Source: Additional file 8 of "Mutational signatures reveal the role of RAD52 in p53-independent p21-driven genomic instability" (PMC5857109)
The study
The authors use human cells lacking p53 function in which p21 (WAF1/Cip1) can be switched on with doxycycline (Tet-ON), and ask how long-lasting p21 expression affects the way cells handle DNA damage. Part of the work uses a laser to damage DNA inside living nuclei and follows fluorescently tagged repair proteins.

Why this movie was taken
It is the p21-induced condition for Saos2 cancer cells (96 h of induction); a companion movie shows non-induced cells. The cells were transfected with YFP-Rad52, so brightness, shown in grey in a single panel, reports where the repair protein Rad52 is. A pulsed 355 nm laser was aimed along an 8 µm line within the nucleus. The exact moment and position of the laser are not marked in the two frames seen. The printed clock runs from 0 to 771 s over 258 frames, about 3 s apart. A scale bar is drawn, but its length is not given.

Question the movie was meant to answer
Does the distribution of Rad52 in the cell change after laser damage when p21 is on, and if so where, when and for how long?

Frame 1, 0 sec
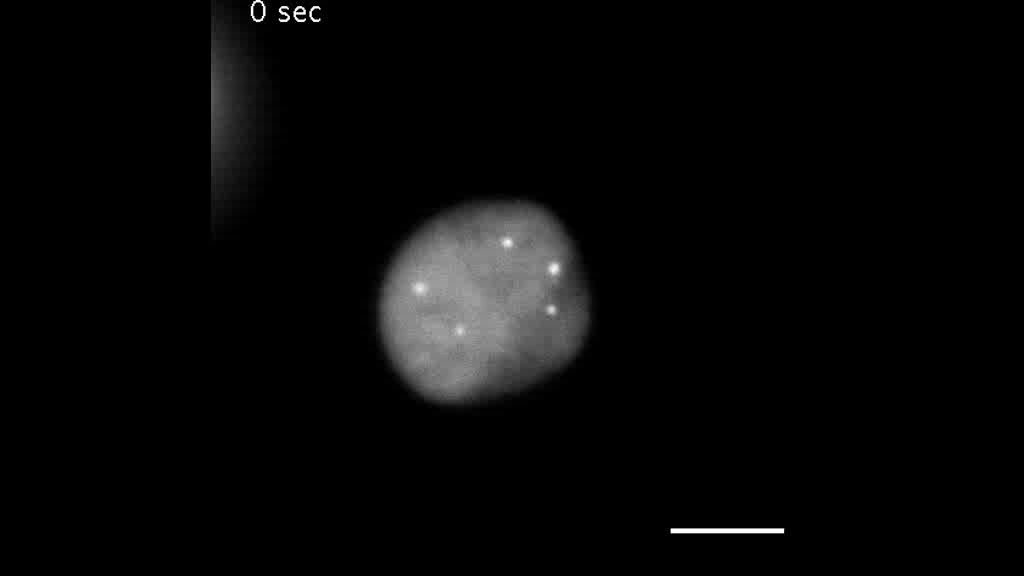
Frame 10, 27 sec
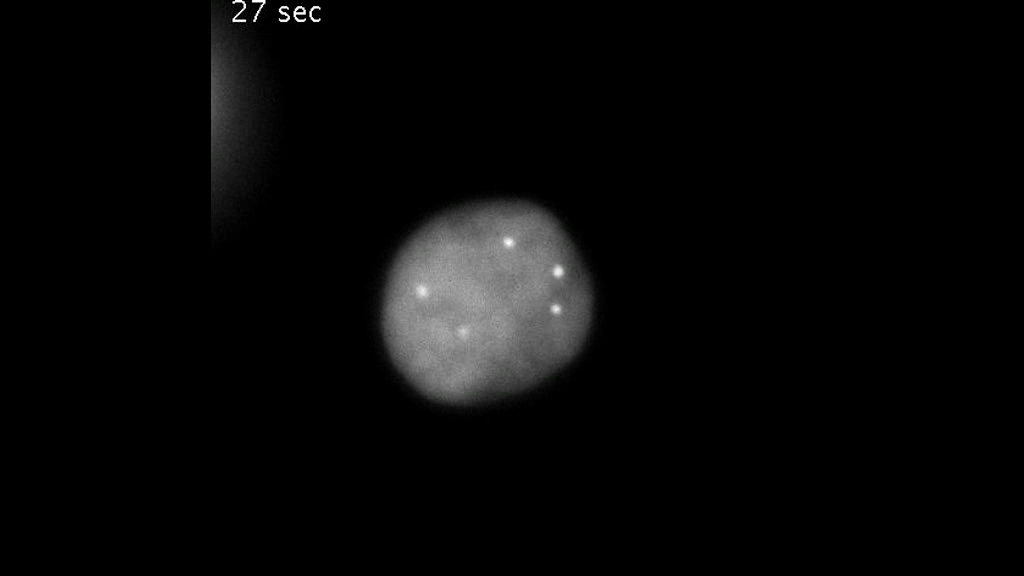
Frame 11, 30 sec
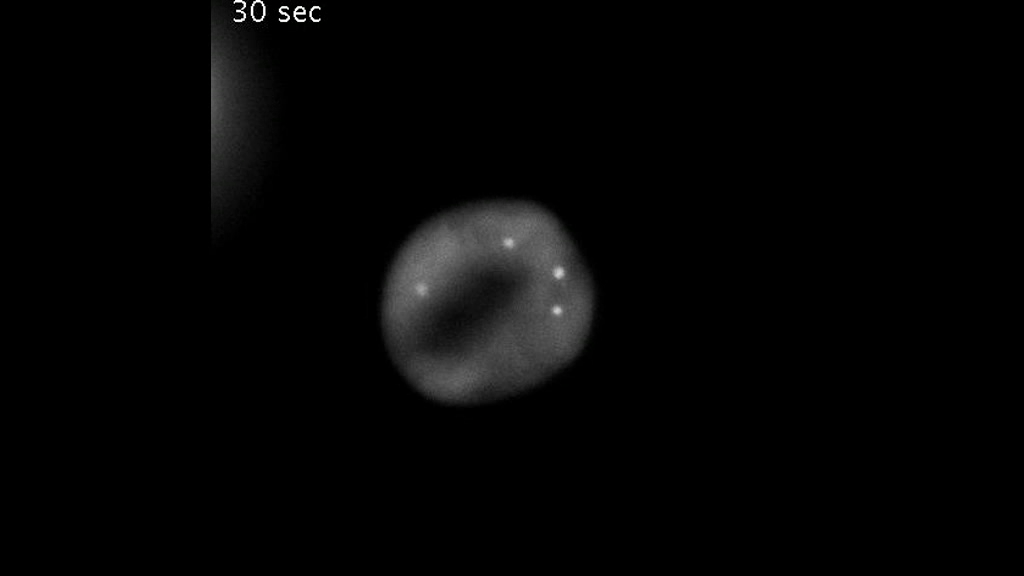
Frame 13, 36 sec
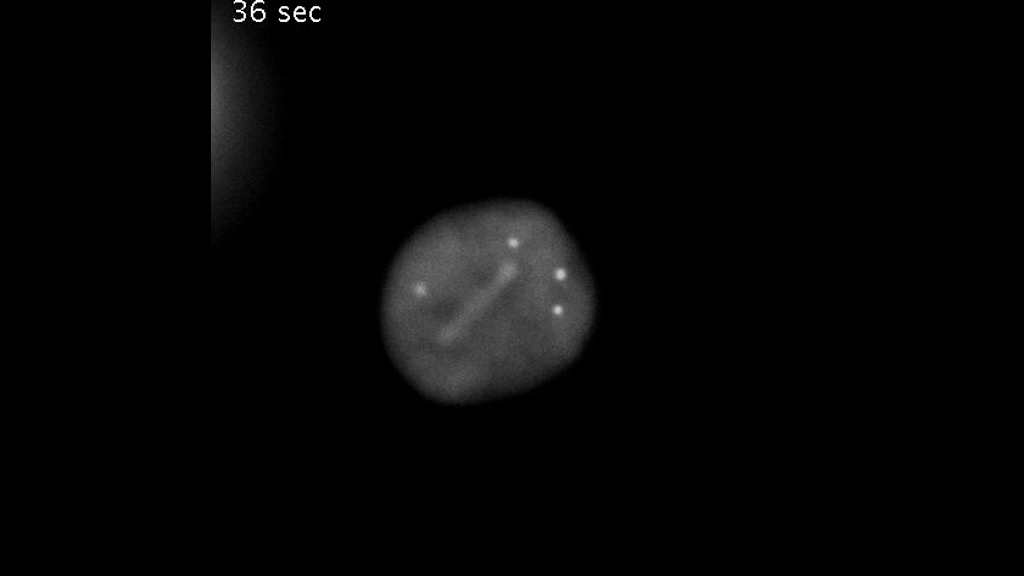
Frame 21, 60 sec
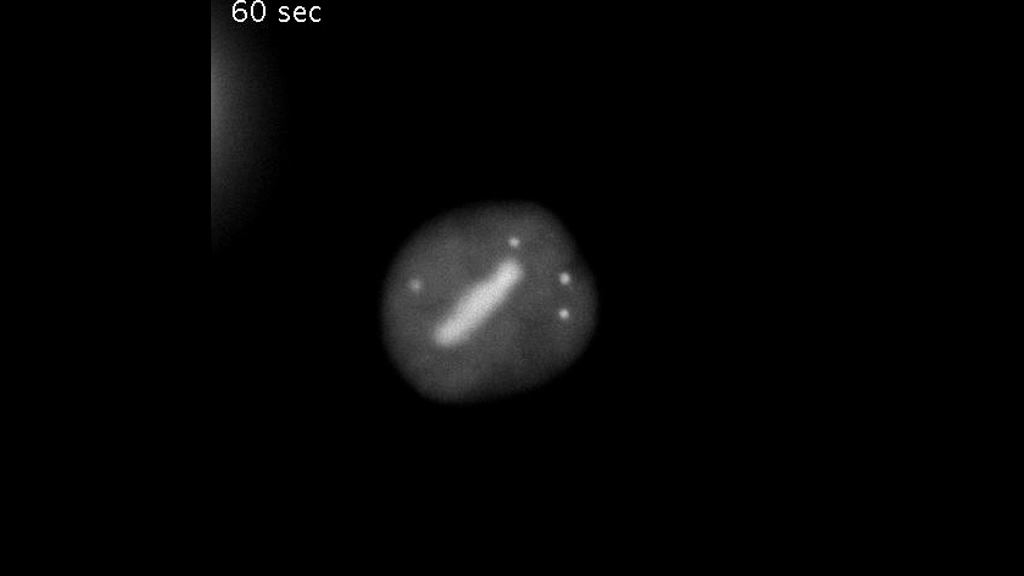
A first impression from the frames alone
Rad52 is retained on damaged chromatin within seconds and peaks about a minute later. Seen: a thin line stands out inside the still-dim bleached band at 33-36 s, 3-6 s after the hit. It becomes the largest Rad52 assembly by 60 s and is brightest at about 78-93 s, while the nucleoplasm drains. Known: Rad52 loading in homologous recombination is usually placed after resection and RPA coating, which take minutes. Inference: the first wave probably uses another cue, such as poly(ADP-ribose), DNA:RNA hybrids or laser-made single strands. A line also forms in the non-induced movie, so this need not depend on p21.

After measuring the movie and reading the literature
Rad52 gathers on laser-cut DNA within seconds
In all three cells bright but not overexposed enough to time, the DNA repair protein Rad52 was piling up on laser-damaged DNA within 6 seconds, which the source paper already plots and which resembles a fast first wave later tested by others; the cause was not tested here.

The cause of this recruitment cannot be tested here: there are no inhibitors, no live RPA, no photobleaching test of retention and no YFP-only control. What can be tested is timing.

A 355 nm laser crosses the nucleus of a p21-induced Saos2 cell between 27 and 30 s, leaving a bleached trough. Three seconds after the first post-hit frame a ridge stands 13% above its shoulders, against pre-hit scatter of 0.5%; at 6 s it is 37% above. Relative to the nuclear mean it is half-way up at 9 s and peaks at 2.3 times its pre-hit value at 54 s. The reader's observation is right for this cell.

Across timeable Rad52 cells, 1 of 3 has the ridge at 3 s and 3 of 3 have it by 6 s. The Saos2 non-induced movie is too clipped to time. The one comparable pair gives no sign that p21 speeds arrival. Both polymerase kappa movies show the ridge at 3 s, so the speed is not special to Rad52.

The gain is net: the line region holds 22% of nuclear signal before the hit and 36% at its peak, and the raw line exceeds its unbleached value. The reader's "draining nucleoplasm" needs narrowing. Distant nucleoplasm falls by a third, but mixing of bleached protein would explain most of that; it ends about 9-18% below the mixed level (arithmetic on). The line also broadens about 2.5-fold, through spreading or chromatin expansion.

The source paper states fast recruitment and plots it in Fig. 5c, with the Saos2 peak near 70 s. In passages read it does not discuss arrival relative to resection.

The nearest paper opened, PMC10516656, found two RAD52 waves at laser tracks. The first comes within about a minute, needs transcription and ARID1A, and does not need EXO1. This makes the reader's resection-independent inference plausible. Several results fit less well: the Li-Fraumeni lines persist rather than fall early, no second rise appears in the main cell, another laser dataset puts RAD52 half-time above 10 minutes, ion tracks give foci after minutes to hours, and hybrid-defective RAD52 mutants still reach laser breaks. General accumulation on opened or PAR-rich chromatin therefore stays a strong rival.

Verdict: a real observation, already plotted by the authors, with a plausible but untested mechanism of a known kind. Next: transcription and PARP inhibition with live RPA and a YFP-only control.

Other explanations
1. General fast accumulation of DNA-binding proteins on opened or PARylated chromatin, or PAR binding (about 32%; can overlap with the best guess). For: 2 of 2 Polk movies have the ridge at +3 s (1.18, 1.14), earlier than 2 of 3 Rad52 cells; the main track widens about 2.5-fold. Against: the main cell's Rad52 reaches 2.3x v. about 1.3x for Polk, but Li-Fraumeni Rad52 OFF reaches only 1.39x, so this is weak. PARP untested. 
2. Dense 355 nm damage giving single strands that overexpressed Rad52 binds at once (about 15%). For: RAD52 kinetics vary with damage density; another laser dataset has half-time >10 min; the cell blebs and dims later. Untested: dose, expression, RPA; RPA within seconds is not excluded. 
3. Optical artefact: YFP dark-state recovery, autofluorescence or refilling (about 3%). For: total nuclear signal regains 13% in 30 s; no YFP-only control. Against: raw line exceeds pre-hit (217 v. 143) and share exceeds pre-hit (36% v. 22%). 
4. p21 speeds arrival: no support in one pair of cells; Li-Fraumeni OFF half-rise +6 s, ON +9 s. The ON line clips from about +18 s, so its half-rise is a lower bound, and n = 1 per condition.

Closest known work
Nearest, opened: PMC10516656. Same: tagged RAD52 reaches laser tracks in a fast wave within ~1 min, unaffected by EXO1 depletion. Differs: 800 nm laser, HCT116/U2OS, transient wave plus a larger second wave, transcription and ARID1A tested. Left as new here: only the finer time points (half-rise about 6-9 s) in p21-switchable cells, already plotted by the source. It credits Yasuhara 2018 Cell (not opened). PMC7026659 (opened): RAD52 at damaged telomeres via CSB and DNA:RNA hybrids; K141A/K144A lose this yet still reach laser DSBs, which speaks against hybrids as the only cue. PMC3408406 (opened): after ions, GFP-Rad52 foci from <10 min to 3 h, slower. PMC8470695 (opened): RAD52 half-time >10 min at laser lesions, against this timing. PMC4756852 (opened): laser dose and PARP shape recruitment; no Rad52 match. PMC4028083 (opened): no match for Rad52 or Rad51. PMC6175878 (abstract only): CSB recruits RAD52 via R loops. PMC5857109 is the source.

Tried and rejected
Rejected: saturation of the main nucleus, repeated frames, refilling alone (line exceeds pre-hit level and share), lamp change (neighbour steady). Narrowed on re-check: 'within 3 s' holds in 1 of 3 timeable Rad52 cells; 'nucleoplasm drains' is mostly explicable by mixing of bleached protein; Saos2 OFF is dropped from the timing count; the match to a transient wave is weakened by the sustained Li-Fraumeni lines. Could not be run: YFP-only, live RPA, inhibitors, FRAP. Searches for PARP-dependent RAD52 laser recruitment gave no direct match, limited to titles and abstracts.

